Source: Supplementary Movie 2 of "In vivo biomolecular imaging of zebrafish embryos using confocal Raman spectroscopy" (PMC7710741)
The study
The authors develop confocal Raman spectroscopic imaging, a label-free laser method that maps molecules from their vibrations, for fixed and living zebrafish embryos.

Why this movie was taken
It is part of a test of how living embryos tolerate the imaging laser. A 3-day-old embryo (the study uses the transparent, pigment-deficient TraNac line), anaesthetised in MS222 and mounted in agarose, was filmed after three consecutive Raman scans with a 785 nm laser (85 mW, 1.5 s per point, 2 µm resolution, 28.5 °C). The companion Supplementary Movie 1 was taken before scanning. This is a single-panel brightfield screen recording, with no fluorescent marker. The paper says the scans crossed the dorsoventral axis, including muscle tissue and the caudal artery and vein. The red square, red circle and green lines are software overlays, not explained in the paper. Scale bar 90 µm. Methods mention 30 s recordings; no clock is shown.

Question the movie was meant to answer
What do the tissue and the blood circulation look like in a living embryo after repeated laser scanning, compared with before?

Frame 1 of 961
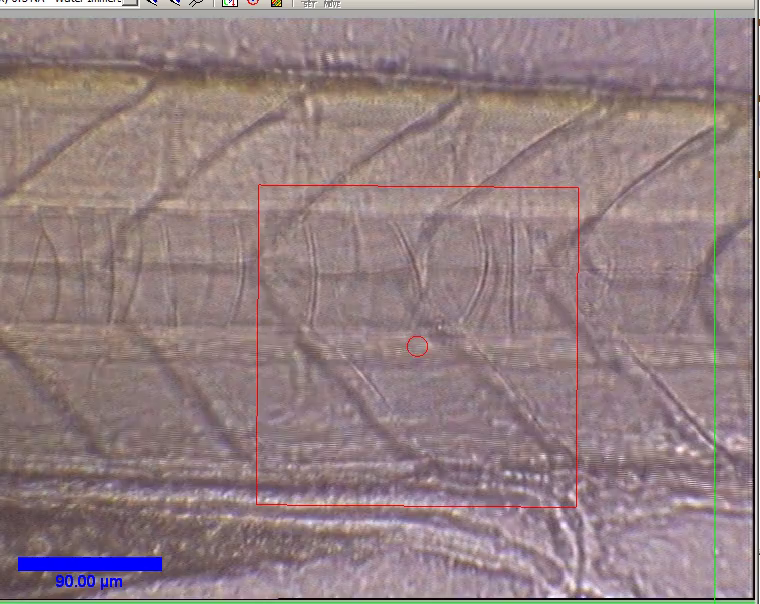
This is the trunk of a living 3-day-old zebrafish in side view, dorsal side up. The head is probably toward the left, because the myotome chevrons point that way and the gut appears to run back to its vent at the lower edge. Its axial rod, the notochord, is packed with fluid-filled vacuolated cells whose turgor against the sheath stiffens the body; their curved boundaries cross it like rungs. Segmental muscle blocks flank it, anchored at the oblique myosepta through which fibres transmit force, though MS222 should now suppress their contraction. At this age, the heart normally drives red cells tailward through the axial artery just beneath the notochord, and they return headward in the more ventral vein.

The experiment asks whether three 785 nm scans harmed this system. Heating or photochemical injury could make muscle opaque, collapse the notochord cells, or cause clotting, bleeding or slowed flow.

At this moment the tissue looks structurally intact: the myosepta are continuous, the notochord cells keep their outlines, and the muscle remains translucent, with no obvious burn or pooled blood. The streaky band beneath the notochord is probably the artery, but one still frame cannot show whether blood is moving; that needs the following frames. Subtler molecular damage would not be visible in brightfield.

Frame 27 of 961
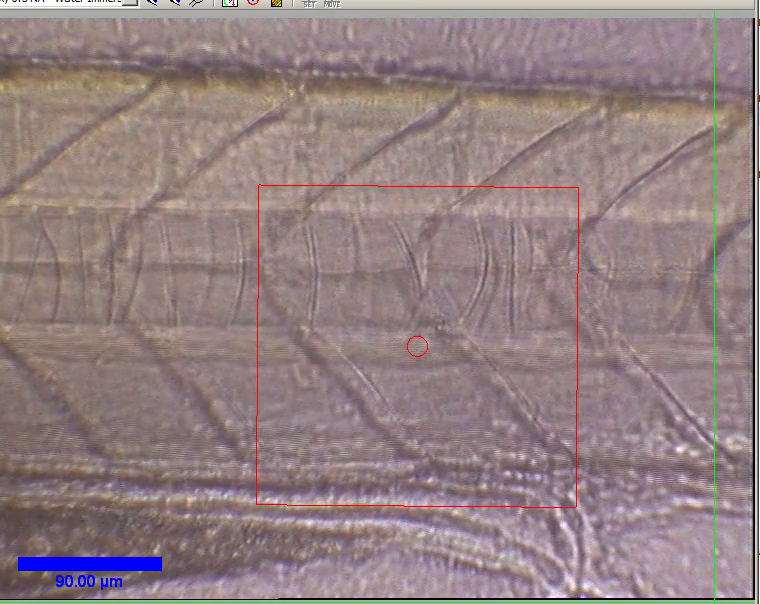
Blood is circulating after the scans: red cells run tailward in the artery beneath the notochord and headward in the vein above the gut. Each interlaced frame catches a fast cell twice, a fraction of a frame apart, and the offset points in opposite directions in the two vessels. It is about 9 µm in each, roughly half a millimetre per second if the two exposures are 1/50 s apart. If the movie spans the 30 s given in the methods, this interval is just under a second, perhaps two to four heartbeats (in other 3-day-old embryos, about 136 per minute at 22 °C and 276 at 28 °C; PMC2291041). That is too short to read a pulse.

In a thin intersegmental vessel crossing the middle of the boxed area, separate red cells creep ventrally, so small branches are open too.

The myosepta and notochord cell boundaries stay in place, so the muscle shows no twitch, as expected under MS222, and the notochord cells show no collapse. No swelling, opacity or pooled blood appears.

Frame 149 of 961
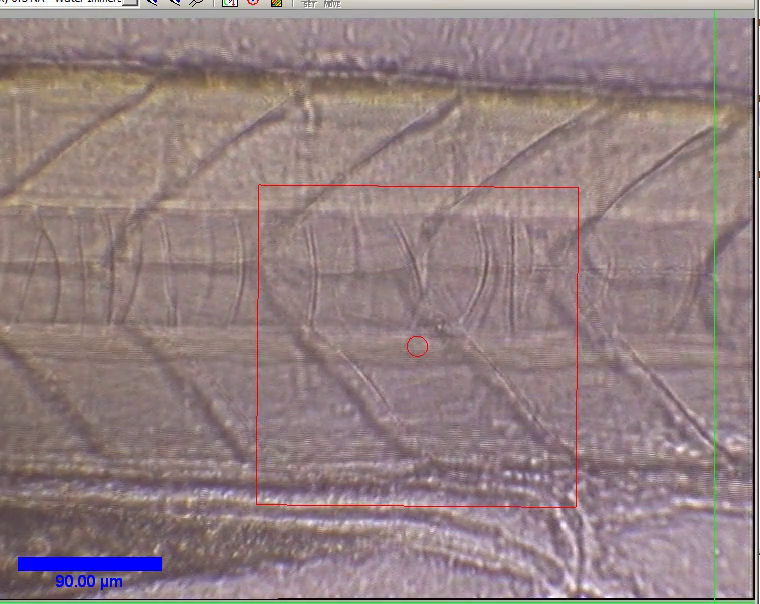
Blood keeps moving through both axial vessels with a steady pulse, and nothing suggests a delayed reaction to the laser. If the movie lasts 30 s, this stretch is nearly 4 s. The artery's interlace striping, which widens as red cells speed up, strengthens and softens about 3.8 times per second, within the range published for this age; static muscle shows no such rhythm. Flow remains tailward in the artery and headward in the vein.

In the intersegmental vessel crossing the boxed area, single red cells can be followed from the level of the notochord, past the artery, down to the vein, so this branch is a venous drain. The row of bright beads between vein and gut stays put, so it belongs to fixed tissue, probably the gut or kidney-duct wall. The changing dark mark near the dorsal end of the next myoseptum headward is blood entering a second, busier intersegmental vessel.

Notochord cells, myosepta and muscle hold their form, with no twitch, swelling or bleeding.

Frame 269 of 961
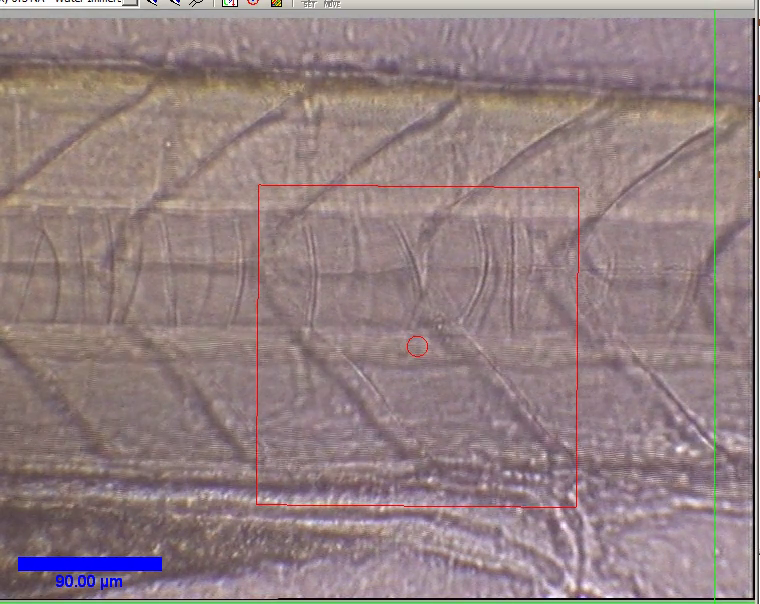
Blood continues to run through the artery and vein, with no sign of slowing, clotting or bleeding. The artery's texture alternates between smooth streaks and a coarse comb of stripes at the same rhythm as before, about 3.8 times per second if the movie lasts 30 s. This is the heartbeat: red cells surge, the interlaced images separate, then the cells slow and the streaks smooth out. Nearby notochord walls stay clean.

Not every cell travels at that speed. In the most headward part of the vein in view, one bright rounded cell creeps headward along the dorsal edge at roughly 10 µm/s, far below the stream. It may be a white blood cell rolling on the vessel wall, though its identity cannot be read here.

The mark near the dorsal end of one myoseptum and the faint vertical streak below the artery at almost the same level belong to one intersegmental vessel carrying red cells ventrally. The notochord walls, myosepta and muscle stay in place, without twitching or new opacity.

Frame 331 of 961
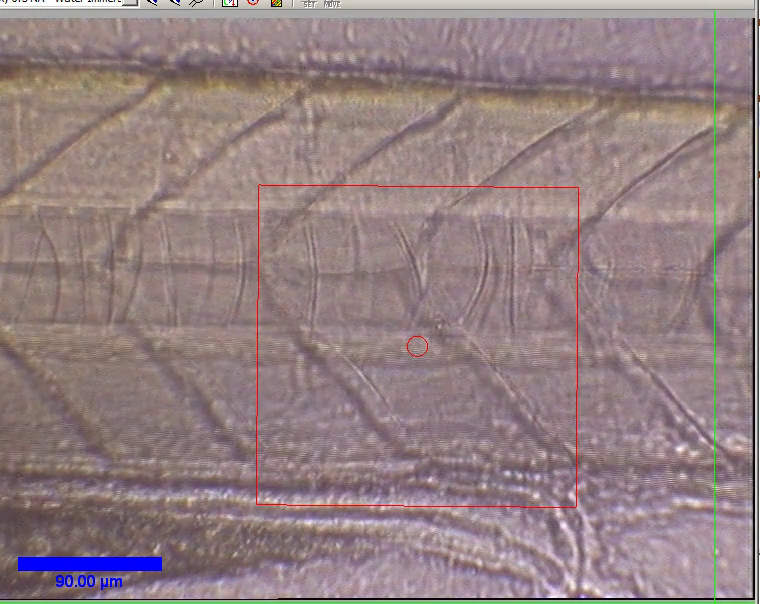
Red cells stream ventrally through a thin intersegmental vessel that drains the vessel running along the back into the axial vein. At the dorsal end of the same myoseptum, the chain of dark and bright blobs sharpens and nearly vanishes as cells and plasma alternate, all within roughly 2 s if the movie lasts 30 s. Cells in the dorsal vessel approach this entry from both sides, headward-moving on its tail side and tailward-moving on its head side. They then descend past the notochord and the artery. The myoseptum beside it holds its place, so a focus change is an unlikely cause. Blood therefore still flows through small branches after the scans, where a clot would most easily stop it.

The artery and vein keep their opposite flows and the artery its pulse. The notochord and muscle blocks show no twitch, collapse or new opacity, and no blood collects around the branch.

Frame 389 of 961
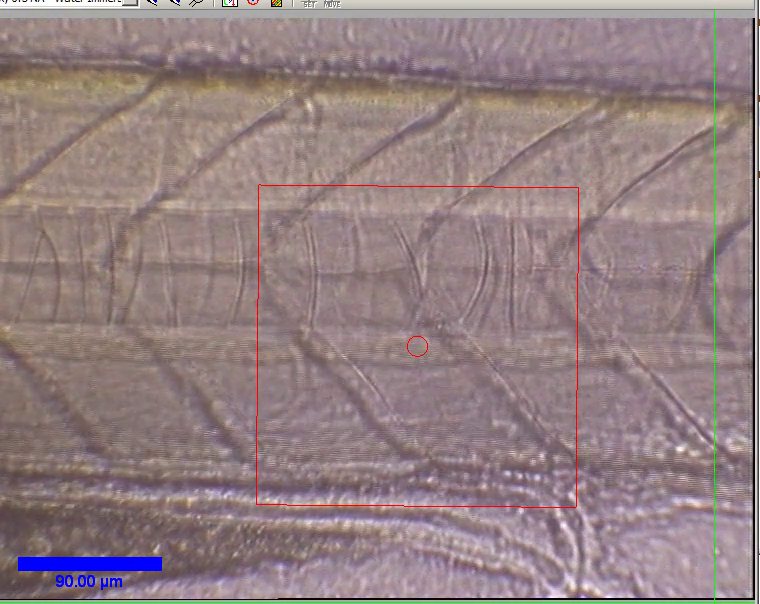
Circulation continues in both the axial trunk vessels and the small side branches, with no sign of a clot forming over this interval, about 1.8 s if the movie lasts 30 s. In the artery, the coarse stripes give way to smoother lengthwise streaks and return at the heartbeat, close to four times per second, as red cells surge and slow.

The venous intersegmental vessel at the dorsal end of the myoseptum again changes from a faint mark to a beaded chain reaching the dorsal edge, then to a curved outline, as red cells pass ventrally in turn. The faint vertical line in the muscle just headward of it is another intersegmental vessel. This one joins the artery, and cells in the dorsal vessel move away from its top in both directions, so it is probably arterial, feeding blood dorsally. The small dot beside it that disappears early on may be a cell in this vessel.

The notochord walls and myosepta keep their shape, and the muscle stays translucent and still.

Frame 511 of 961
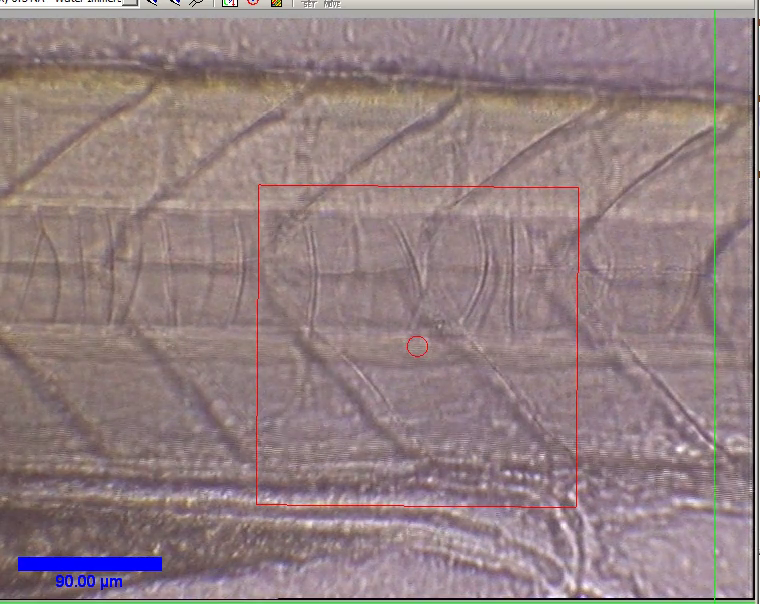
Blood still moves through the axial vessels and the side branches, so circulation shows no delayed failure over about 3.8 s more, if the movie lasts 30 s. The busy venous intersegmental vessel holds a distinct outline, fades almost completely, regains a beaded chain, then fades again by the end. Repeated clearing and refilling shows red cells arriving in groups and argues against a lodged clot. Its slower neighbour in the next segment tailward makes this clearer: one lone cell enters, then about two seconds later a close train of several cells follows, all moving ventrally at roughly 35–50 µm/s.

Below the artery, the faint curved outline that shrinks to a short vertical streak is the lower part of the busy branch, seen with different contents. The artery keeps its pulse, near 3.8 per second. By contrast, the bright granules beside the vein, at the ventral end of the most tailward myoseptum, stay in place, so they are probably fixed tissue rather than trapped blood cells. Muscle and notochord remain unchanged.

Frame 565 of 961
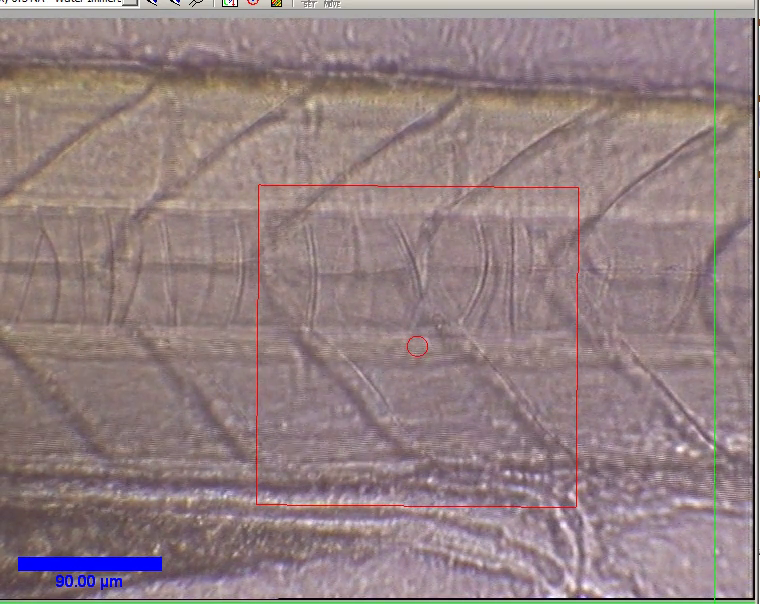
Red cells return through the side branch to the vein over about 1.7 s (if the movie lasts 30 s). The branch's dorsal end refills with blobs, narrows to a bright elongated body and ends as a paired outline, while below the artery a beaded streak gives way to a small dot that shifts ventrally. In the next segment tailward, cells move the same way, a close train of them descending past the notochord.

Both branches continue past the artery to the vein and carry blood ventrally, which makes them venous intersegmental vessels; in larval blood-flow studies this downward travel defines them, and upward travel the arterial ones (PMC9251365).

The gut also begins to move. Toward the end of this interval, a stretch of its wall shortly headward of the vent shifts and starts to lose its sharp outline, perhaps the start of a slow contraction or passing contents. The artery and vein keep flowing, and the muscle and notochord show no new damage.

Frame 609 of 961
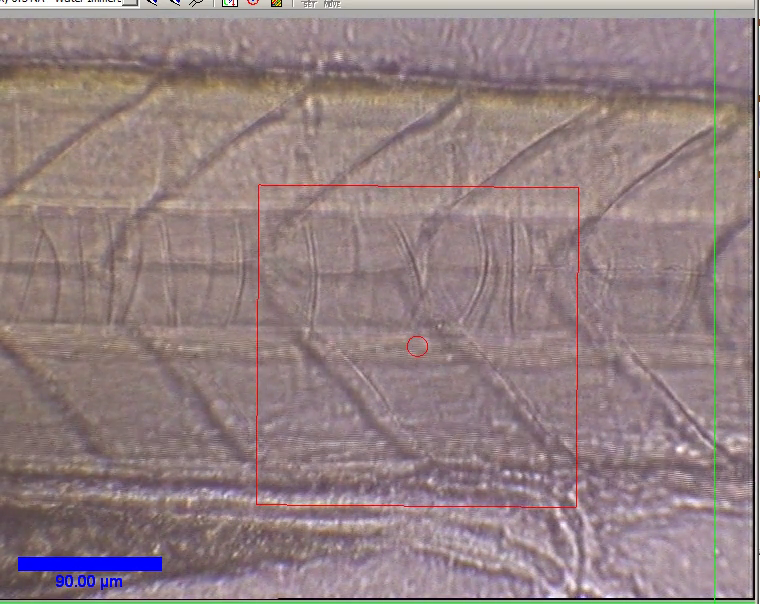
The gut wall continues to change shape while blood keeps flowing, over about 1.4 s (if the movie lasts 30 s). Shortly headward of the vent, the wall's bright and dark outlines dissolve into an indistinct stretch that widens headward. The myosepta and the bright granules nearby stay fixed, so this is local, probably a slow gut contraction or contents passing, rather than a drift in focus or a body twitch. A living gut is as likely a cause as any effect of the laser.

The artery's stripes strengthen and soften with the heartbeat, and the vein flows headward. The busy venous branch's dorsal end changes from a paired outline to a curved body, then a more beaded form, as different red cells and cell orientations occupy the narrow lumen. In the next segment tailward, the small rounded outline is a red cell in the neighbouring venous branch, where single cells can be followed ventrally.

The notochord cells and muscle hold their form, with no new opacity or bleeding.

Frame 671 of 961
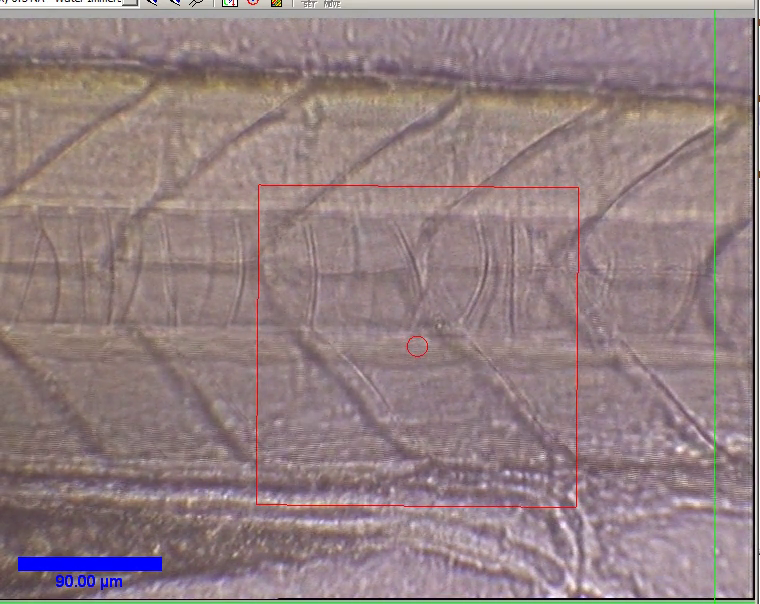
Blood keeps passing through the axial vessels and side branches, with no sign of a blockage over about 1.9 s (if the movie lasts 30 s). The busy venous branch again alternates between distinct bodies and near-clear moments as red cells descend in groups, and single cells move ventrally in its tailward neighbour too. The artery's stripes keep the beat, near 3.8 per second, and the vein still runs headward. The stretch of gut wall headward of the vent stays blurred and displaced, so whatever moved the gut is being held rather than passing in a moment.

One small refractile speck stays put at the notochord's ventral edge, beside a myoseptum crossing inside the boxed area. It was already there in the first frame. Its immobility argues against a circulating red cell; it might be a residual pigment granule, debris or a tiny local lesion, and only the same spot before scanning could tell. The tissue around it shows no swelling or bleeding, and the nearby notochord walls and muscle hold their form.

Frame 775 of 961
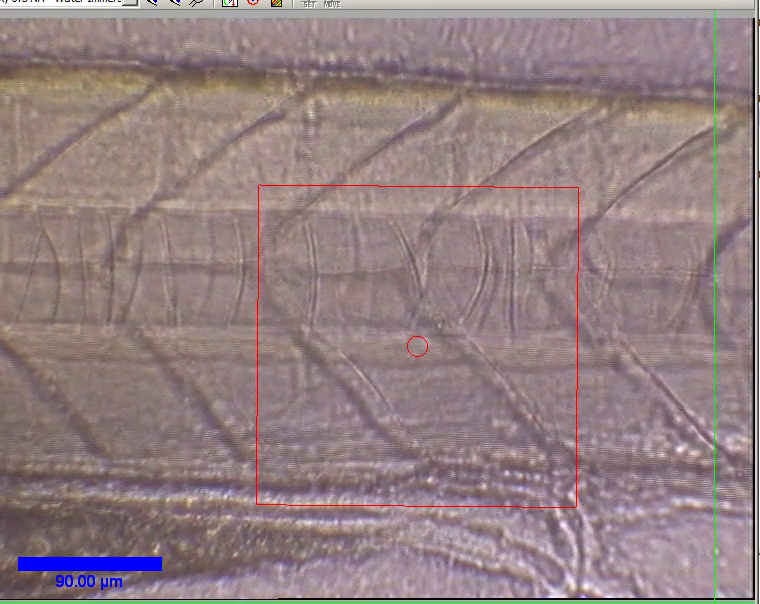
Blood flows through the axial vessels and the side branches over about 3.3 s more (if the movie lasts 30 s), so the scanned trunk shows no late circulatory failure. The vein can be traced tailward past the last myoseptum in view, slanting ventrally beneath the fixed granules. Its red cells move headward there as well, so one continuous channel returns blood from the tail over the vent region. The granules beside it keep their arrangement, which again argues against trapped blood cells.

The busy venous branch passes through curved outlines, a beaded chain and a compact bright body, then ends as a faint, ladder-like streak, as red cells enter and leave its narrow lumen. In the next segment tailward, three cells in succession enter dorsally, run down past the notochord and reach or cross the artery's level.

The gut wall stays blurred for most of this stretch and begins to sharpen toward its end. The speck at the notochord's ventral edge stays put without visible spread, and the adjoining notochord walls and muscle remain intact.

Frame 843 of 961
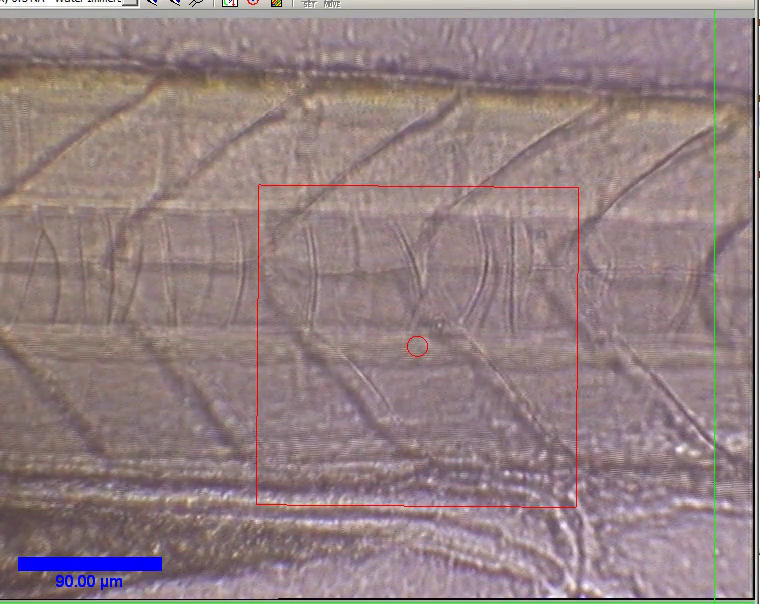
Red cells pass through the venous side branches in separated groups, with plasma-filled gaps between them, over about 2.1 s (if the movie lasts 30 s). At the busy branch's dorsal end, the faint ladder-like streak gives way to brighter, curved outlines, then a small rounded body. In the next segment tailward, a pair of cells enters close together and travels ventrally, with an empty stretch of vessel behind it. Below the artery, the busy branch's paired vertical streak and curved tail stay visible for roughly the first half, then fade until the muscle there looks almost clear. A lodged clot should have stayed put, so the lower branch is open to the vein.

The artery keeps its pulse and the vein its headward flow. The gut wall headward of the vent regains much of its outline, so its movement was slow and reversible. The speck at the notochord's ventral edge has not spread, and the notochord walls, myosepta and muscle remain unchanged.

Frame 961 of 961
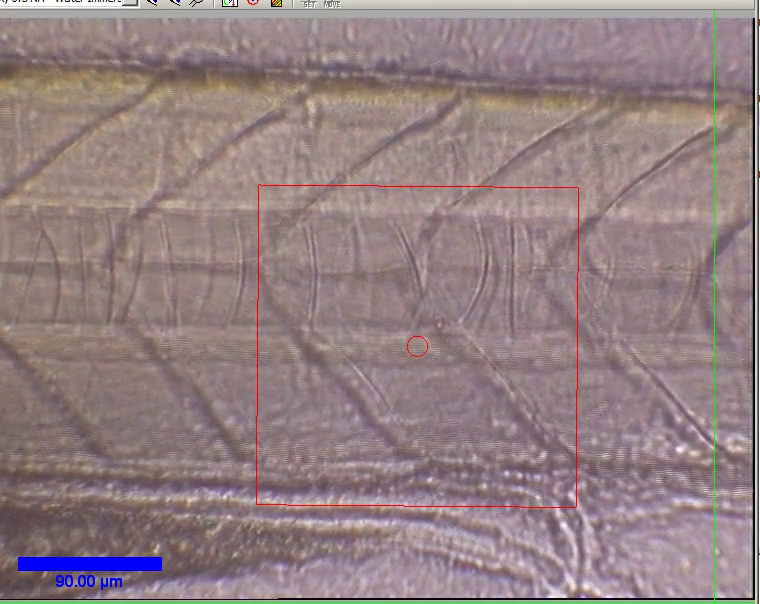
Blood keeps moving to the end of the recording, about 3.7 s more if the movie lasts 30 s: tailward in the artery, headward in the vein, with the pulse still near 3.8 per second. Three scans have therefore not stopped circulation in this trunk, and it did not fade during the recording. The dorsal end of the busy venous branch again passes through beaded, faint and compact forms, then ends as an elongated chain, and single cells still descend in its tailward neighbour. Where the most tailward complete myoseptum crosses the artery's dorsal edge, small blobs appear, fade, return briefly as a comb-striped body, then fade again. They are probably red cells of yet another venous branch, which runs ventrally across the artery to the vein.

The gut wall's outline is continuous again. The notochord, muscle and fixed speck show no collapse, twitch, opacity or spreading damage. This supports short-term tolerance of the laser, but cannot exclude slower flow than before scanning, molecular damage or later injury.

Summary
In this 3-day-old trunk, the turgid notochord stiffens the body and segmental muscle attaches at the myosepta. Axial vessels carry blood to and from the tail, and intersegmental branches serve the muscle between them. Times assume that the movie lasts 30 s.

Throughout, red cells ran tailward in the artery and headward in the vein, at roughly half a millimetre per second if the camera's paired exposures are 1/50 s apart. The artery pulsed steadily about 3.8 times per second. Three intersegmental vessels carried red cells ventrally, across the artery to the vein, so they are venous. In the slowest, which crosses the boxed area, single cells were followed along most of the vessel at about 35–50 µm/s. Its busier headward neighbour drained cells arriving from both sides along the dorsal vessel. A fourth, further headward, joined the artery and was probably arterial.

The muscle never twitched, as expected under MS222. It stayed translucent, and the notochord cells kept their outlines. A stretch of gut wall headward of the vent shifted and blurred from about 17 s, then largely recovered by about 26 s, probably a slow gut movement. No clot, bleeding or swelling appeared.

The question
After three scans the tissue looks intact: myosepta, notochord walls and muscle match between frames 1, 269, 511, 671 and 961. Blood circulates in the right directions and does not fade: the axial flows and pulse are the same early and late (frames 27–149 and 843–961), and the side branches keep passing cells (frames 331, 511, 701–845).

Supplementary Movie 1, before scanning, shows the same organisation: a pulsing artery, a streaming vein and several segmental vessels with moving blood. Its pulse is slower, about 2.9 per second if it also lasts 30 s. The two views do not match in pigment, focus or notochord pattern, so they may show different embryos or positions, and the difference cannot be blamed on the laser. Temperature alone can do more: in other 3-day-old embryos the heart rate rose from 136 per minute at 22 °C to 276 at 28 °C (PMC2291041). Molecular damage and later injury remain possible. The movies support short-term tolerance but do not prove the absence of harm.

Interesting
First, red cells enter the slow venous branch singly or in close groups, with gaps from about 0.2 to 2 s, while the artery pulses regularly. The gaps are certain; their cause is not. Uneven sharing of cells at upstream branch points is more likely than the heartbeat, which is much faster than most gaps. High-speed imaging of *gata1*:dsRed red cells with heartbeat recording, in the same embryo before and after scanning and across MS222 doses, would test it.

Second, three neighbouring intersegmental vessels drain to the vein, although in other embryos arteries and veins balance near 50:50 along the trunk (PMC6737902). This may be a local run, or vessels of the left and right sides may overlap in this view. Confocal imaging of *kdrl* and *flt1* reporters would show each side's connections.

Third, a fixed refractile speck lies at the notochord's ventral edge, inside the overlay box, from the first frame. It could be residual pigment, debris or a tiny laser lesion. It did not spread, so growing injury looks unlikely, but its origin is unknown. The same site imaged before scanning, unscanned siblings and a cell-death dye would distinguish these.

